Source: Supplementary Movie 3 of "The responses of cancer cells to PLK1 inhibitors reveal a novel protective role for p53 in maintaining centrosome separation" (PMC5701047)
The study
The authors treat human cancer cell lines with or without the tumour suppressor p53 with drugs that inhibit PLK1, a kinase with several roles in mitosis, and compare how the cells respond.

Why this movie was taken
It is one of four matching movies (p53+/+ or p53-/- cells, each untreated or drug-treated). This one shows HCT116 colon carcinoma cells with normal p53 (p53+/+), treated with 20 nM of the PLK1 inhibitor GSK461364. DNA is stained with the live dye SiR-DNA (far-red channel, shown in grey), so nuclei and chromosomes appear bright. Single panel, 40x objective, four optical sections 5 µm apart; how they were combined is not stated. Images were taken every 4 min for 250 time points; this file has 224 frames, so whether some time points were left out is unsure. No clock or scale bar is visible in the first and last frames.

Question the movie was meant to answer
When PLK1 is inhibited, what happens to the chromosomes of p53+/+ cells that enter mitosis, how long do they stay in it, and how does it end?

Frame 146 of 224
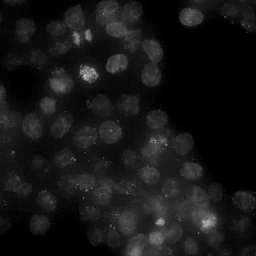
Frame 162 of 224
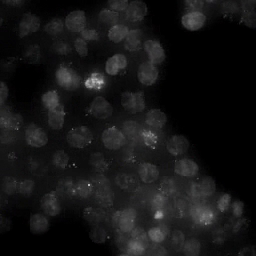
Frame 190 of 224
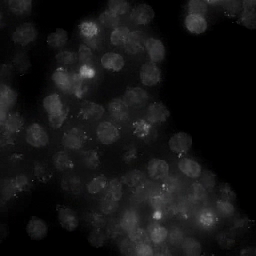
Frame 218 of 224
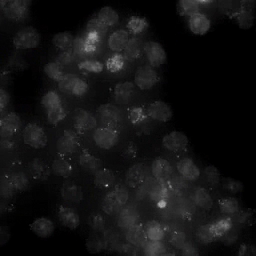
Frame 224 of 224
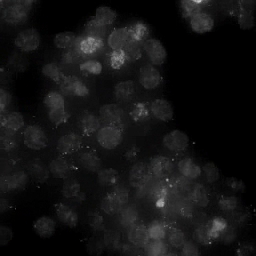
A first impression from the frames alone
After about 4 h of arrest, a cell leaves mitosis by a very unequal split, and both pieces decondense. Seen: the granular cluster stretches at 183-184, becomes one large compact mass and one small piece at 185, and the pieces move apart. The large one becomes a smooth, elongated nucleus and the small one a dim mass. Known: slippage should give one mass, and apoptosis should give shrinking fragments. Inference: the cell began anaphase with many chromosomes off the spindle equator, or on an asymmetric spindle, producing strongly aneuploid daughters despite working p53. Depth may exaggerate the inequality.

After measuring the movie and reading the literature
Drug-delayed cancer cell splits its DNA unevenly
One human colon cancer cell with working p53, held in mitosis for about four hours by a PLK1-blocking drug, left mitosis with its chromosomes in two masses holding roughly three quarters and one quarter of the visible DNA (1 of 12 divisions measured in this movie), but whether it truly divided in two is not visible.

What cannot be tested comes first. The file has one DNA channel, so true anaphase, spindle asymmetry, cytokinesis and ploidy are all out of reach. What can be tested is whether one cell parted its DNA unequally, and it did: 1 of 12 divisions measured in this treated p53+/+ movie, against 0 of 47 in the three other movies.

The cell enters mitosis at about frame 125. For some 60 frames, about four hours if no time points were dropped, its chromosomes stay a granular, turning cluster without a flat plate in the frames viewed. It stretches at 183-184, and at 185 two sharp masses appear and move from 15 to 25 pixels apart.

The large mass carries 3.0-3.3 times the signal of the small one by the method used for controls. Across other masks, backgrounds and frames to 190 the range is 2.7-4.5. About 12% of signal is lost at the split; giving all of it to the small mass still leaves about 2.6. The 58 other divisions gave 1.01-1.65. They are not a full census, and none is matched for a four-hour arrest.

The large mass widens into a textured nucleus and lasts to the end, against death. The small mass blurs and then overlies another nucleus, so the first reader's 'both pieces decondense' is shown for one piece only.

The mechanism stays open. Scattered cells can slip out of mitosis with two or three chromatin masses (PMC3149067), so two masses do not exclude slippage. A neighbour here made two masses that rejoined without exit, which counts against reading separation as anaphase. The abrupt parting followed by decondensation favours an anaphase-like exit, about 0.55, over slippage, about 0.30. Aneuploidy is inferred.

The source paper scores these movies for time in mitosis and completion of cytokinesis; four hours lies inside its Fig. 6B box. It stresses p53-dependent return to 2N while allowing mixed outcomes, and its flow histograms show >4N and sub-G1 cells too. Unequal segregation was not found in the parts read. Segregation failure and escape under PLK1 inhibition in HCT116 are known (PMC5856809), as are presumed aneuploid survivors (PMC2945759).

This is one measured example of a known kind of faulty exit, without a repeat. It says nothing about frequency or about p53. Its use is a caution: exit under the drug need not mean equal division, and scoring DNA ratios against arrest length, with the phase-contrast channel, would test how often.

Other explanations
1. Slippage with two chromatin clusters (scattering or partial cohesion loss, no true anaphase): about 0.30. For: no plate; long arrest; PMC3149067 describes scattered cells exiting with two or three masses; separation and rejoining in another cell. Against: separation within 1-2 frames, then movement apart. The first reader's premise that slippage gives one mass is not generally right.
2. Equal division made to look unequal by depth: about 0.08. For: four sections 5 um apart, combination unknown; 12% of signal is lost at the split; small mass blurs after 187. Against: at 185 both masses are sharp and the ratio is already 3; assigning all lost signal to the small mass leaves about 2.6; 58 other divisions do not exceed 1.65.
3. Apoptosis or fragmentation: about 0.04. Against: the large mass widens into a textured nucleus to 224. For: small piece not followable.
4. Small mass from another cell, or display, drift or splicing fault: about 0.03. Against: continuous with the parent cluster at 183-184; peak 245 is below clipping; no duplicate frames.

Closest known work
NEAREST, opened: PMC3149067. After extended metaphase arrest, cells with scattered chromosomes can exit by decondensing and separating chromatin into two or three distinct masses. Same: long arrest then exit with separate masses. Differs: HeLa/RPE1, CENP-E inhibition, 10-25 h in the aberrant state, no DNA ratio in the passages read.
Opened: PMC5856809. Live H2B imaging of HCT116 with PLK1 inhibitor BI6727: prolonged arrest, escape, polyploid cells, segregation failure scored, lagging chromosomes shown. Differs: 100 nM, about 10.9 h arrest, no 3:1 split described in the passages read.
Opened: PMC2945759. BI 2536 arrests rat cardiac fibroblasts; survivors multi- and micronucleated, inferred aneuploid. Differs: no unequal division followed in the passages read.
Opened: PMC6487694. Volasertib and p53 in lung cancer cells; no unequal split in the passages read.
Not opened, abstracts only: PMC4673239 and PMC4506520, CENP-E inhibition to cause missegregation.
LEFT AS NEW: only one measured, roughly 3:1 example at 20 nM GSK461364 in p53+/+ HCT116 after about 4 h.

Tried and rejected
First automatic split search gave no output; rerun with a simpler background. First coordinates for the neighbouring division at 126 were wrong and its ratios in a check are discarded; corrected in a check. Box total above threshold 60 in a check is not used as a conservation test because the box includes a dim neighbour and rises through the arrest (17,940 at 126 to 31,345 at 182). Treated p53-/- candidates: frame 49 is 1.65 and both masses persist as nuclei; frame 28 is an ordinary division; the others checked are overlapping arrested cells, an even large-cell division, or unresolved. The main-movie cell at (91,43) resembles a second unequal split at 213-219 but rejoins by 221-224, so it is not a repeat and counts against reading separation as anaphase. That the dim mass at 218 is the small piece alone: rejected, a neighbouring nucleus overlaps it.

